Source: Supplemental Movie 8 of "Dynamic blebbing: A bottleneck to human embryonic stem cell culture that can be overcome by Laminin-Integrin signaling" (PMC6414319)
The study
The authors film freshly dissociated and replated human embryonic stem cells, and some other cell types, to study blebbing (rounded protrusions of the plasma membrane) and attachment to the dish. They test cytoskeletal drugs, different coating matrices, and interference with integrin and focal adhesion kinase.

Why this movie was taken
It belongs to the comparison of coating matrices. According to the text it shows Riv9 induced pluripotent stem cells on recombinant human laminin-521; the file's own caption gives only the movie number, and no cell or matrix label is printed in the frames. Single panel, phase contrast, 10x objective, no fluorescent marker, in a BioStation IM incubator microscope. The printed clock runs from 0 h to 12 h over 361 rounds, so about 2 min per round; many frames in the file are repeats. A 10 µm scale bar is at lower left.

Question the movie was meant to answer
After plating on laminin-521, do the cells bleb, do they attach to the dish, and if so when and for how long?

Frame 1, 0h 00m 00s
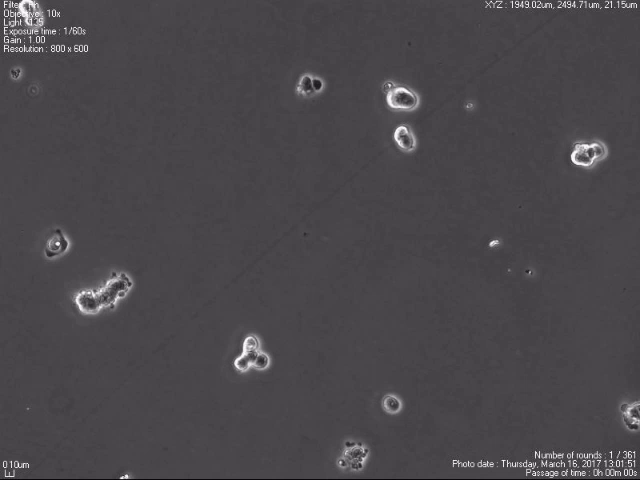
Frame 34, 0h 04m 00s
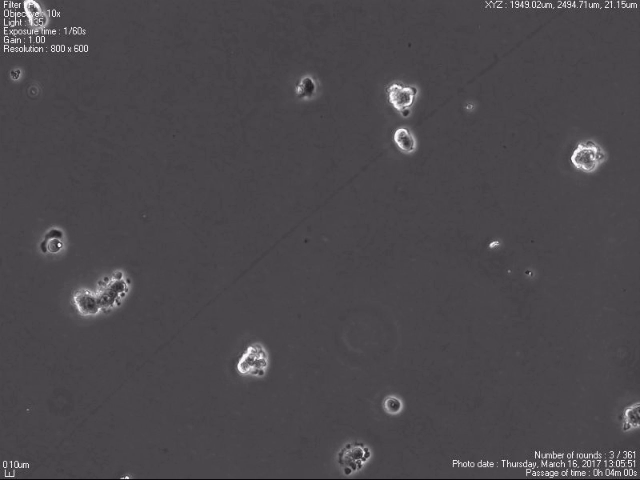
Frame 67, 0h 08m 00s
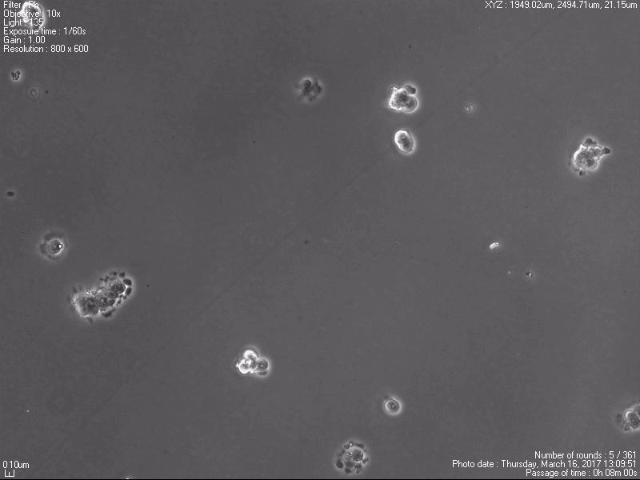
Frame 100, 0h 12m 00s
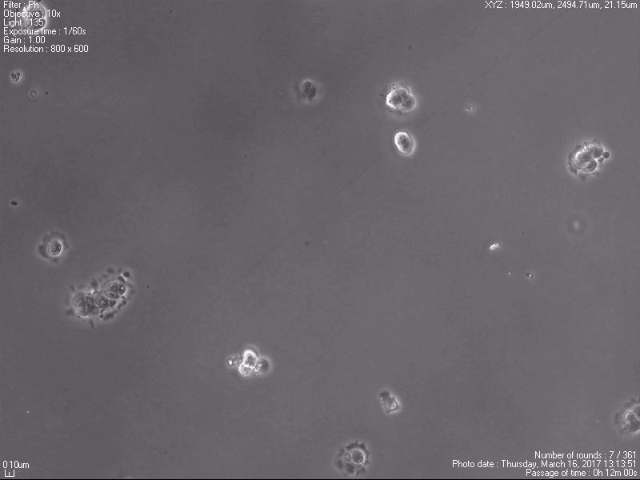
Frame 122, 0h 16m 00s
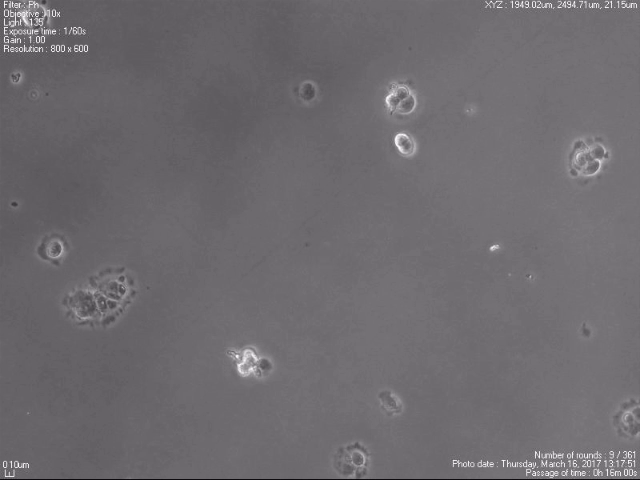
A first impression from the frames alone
Three separate groups turn from smooth to knobby within the same four minutes. Seen: at clock 0 the upper cluster and far-right group have mostly smooth bright rims and the three-lobed group has smooth lobes. At 4 min all three are ruffled or knobby. The oval cell stays smooth. Knowledge: Rho/ROCK-driven blebbing is expected after dissociation, but it need not start together in separate cells. Inference: a shared trigger may act at this moment, such as warming after transfer, settling onto laminin, or a mechanical or medium disturbance at the start of imaging. If so, part of the early blebbing would reflect touchdown or handling rather than dissociation alone. With one image every four minutes, the three groups could also have been caught by chance in phase.

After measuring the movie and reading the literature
Smooth cells start blebbing at staggered times
In the first four minutes two of eleven stem-cell groups clearly change from smooth to knobby, but five were already knobby, one was partly so, and three changed only 8 to 32 minutes in, so a trigger shared by the whole dish is not supported, although a start-of-filming effect on a few groups cannot be excluded.

After stem cells are separated and replated they throw out short-lived surface blebs before they attach. The first reader saw three clumps turn from smooth to knobby between clock 0 and 4 min and proposed a shared trigger. The tests that would settle cause cannot be run: temperature, contact and the minutes before clock 0 were not recorded.

The change is real for two of eleven groups. The upper cluster and three-lobed group lose their smooth outlines and gain dark blebs. The far-right group is already uneven at clock 0. Drift-corrected change is 0.24 and 0.28 for the two, against 0.01-0.03 for dust and two quiet cells, and background and particles are steady, so focus and exposure are excluded.

The whole field is not synchronous. Five groups already bleb in the first image. Three stay smooth and change later: the top-left clump by 8 min, the ring cell at 8-12 min, the oval at about 28-32 min. A trigger acting on every cell is therefore not supported.

Whether some groups responded to the start of filming is less certain. Chance gives two of five in the first interval with P = 0.10-0.51 depending on the model, but three of six with only 0.02-0.37. The answer turns on the far-right group, which I do not count as a clean switch. Several already blebbing groups also change most in the first interval.

Other movies show no simultaneous switch in 3 of 3 usable cases. Movie 5 (Riv9) has most groups blebbing from the first frame and one oval blebbing late; its first interval is too noisy to exclude a small effect. In Movie 4 nearly all cells bleb at the start. In Movie 1 one of six cells becomes blebby within a minute.

Chance phase of cycling blebs is weaker: blebs last about 30 s, but blebbing hESC carry 4-11 at all times.

What times each start is inferred. Ring and oval flatten directly after turning irregular, upper and right within some 20 min. This resembles the ROCK-dependent blebbing phase at first contact in fibroblasts, PMC2581916.

The paper plots about 94% of Riv9 blebbing at time zero on laminin-521, while its laminin hESC start near 29% or 50%. It does not discuss individual onset. I read this as ordinary blebbing with staggered visible onset.

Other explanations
1. Trigger at start of imaging (warming, medium disturbance) acting on part of the field: about 15%. For: two or three groups change together; uniform-time model gives 0.02-0.03 if three. Against: five blebbed before, three stayed smooth through it; no simultaneous switch in Movie 5. A trigger acting on every cell is below 5%.

2. Already cycling blebs caught between images: about 10%. The paper gives 8 s formation and 22 s retraction, so images 4 min apart are effectively independent. Against: blebbing hESC carry 4-11 blebs at all times, so a wholly bare clump is unlikely to be cycling; that figure is for hESC, not Riv9 clumps.

3. Settling, rotation or compaction as the main cause: about 5%. The three-lobed group compacts and its centre moves about 5 px, which may be part of its change. Against: new dark blebs.

4. Apoptotic blebbing: under 2%; the paper places it after 90 min with bright blebs.

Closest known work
Nearest opened: PMC2581916 (passages). Fibroblast spreading has an early contact phase dominated by non-apoptotic blebbing, blocked by ROCK inhibitor, before fast spreading. Same: blebbing then spreading. Different: fibroblasts at 2 s steps, with contact imaged. Left as new: only the timing of individual Riv9 clumps in one field, a descriptive detail.

PMC6414319 (source, opened): population fractions of blebbing and attached cells, not individual onset.

PMC4807848 (passages): detached cells round in 30-60 s and store excess surface in bleb-like protrusions; about rounding, not onset after plating.

PMC4110749, PMC4743914: search hits only, not opened.

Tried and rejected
Against my reading: (a) uniform-time model, P = 0.02-0.03 for three of six in the first interval. (b) The first interval has the largest change for left single (0.52), bottom (0.40), dark cell (0.37) and three-lobed (0.28); for the three already blebbing this fits blebbing that fades on attachment, but a start-up burst would look similar. (c) In Movie 5 the first interval is the largest for d, h and oval, and slightly raised for others, while its dust control is also raised (0.08), so it is uninterpretable, not negative. (d) Movie 5's oval was not fully smooth at 0 min, and Movie 1's cell already had a faint irregular rim.

Solidity, form factor and texture were poor bleb scores: halo contrast falls as cells flatten, and the three-lobed group's solidity rose. The change score does not separate blebbing from spreading, but does detect the ring and oval switches. Onsets were read by eye by one unblinded reader. One search on cooling and rewarming found no test of warming as a bleb trigger.

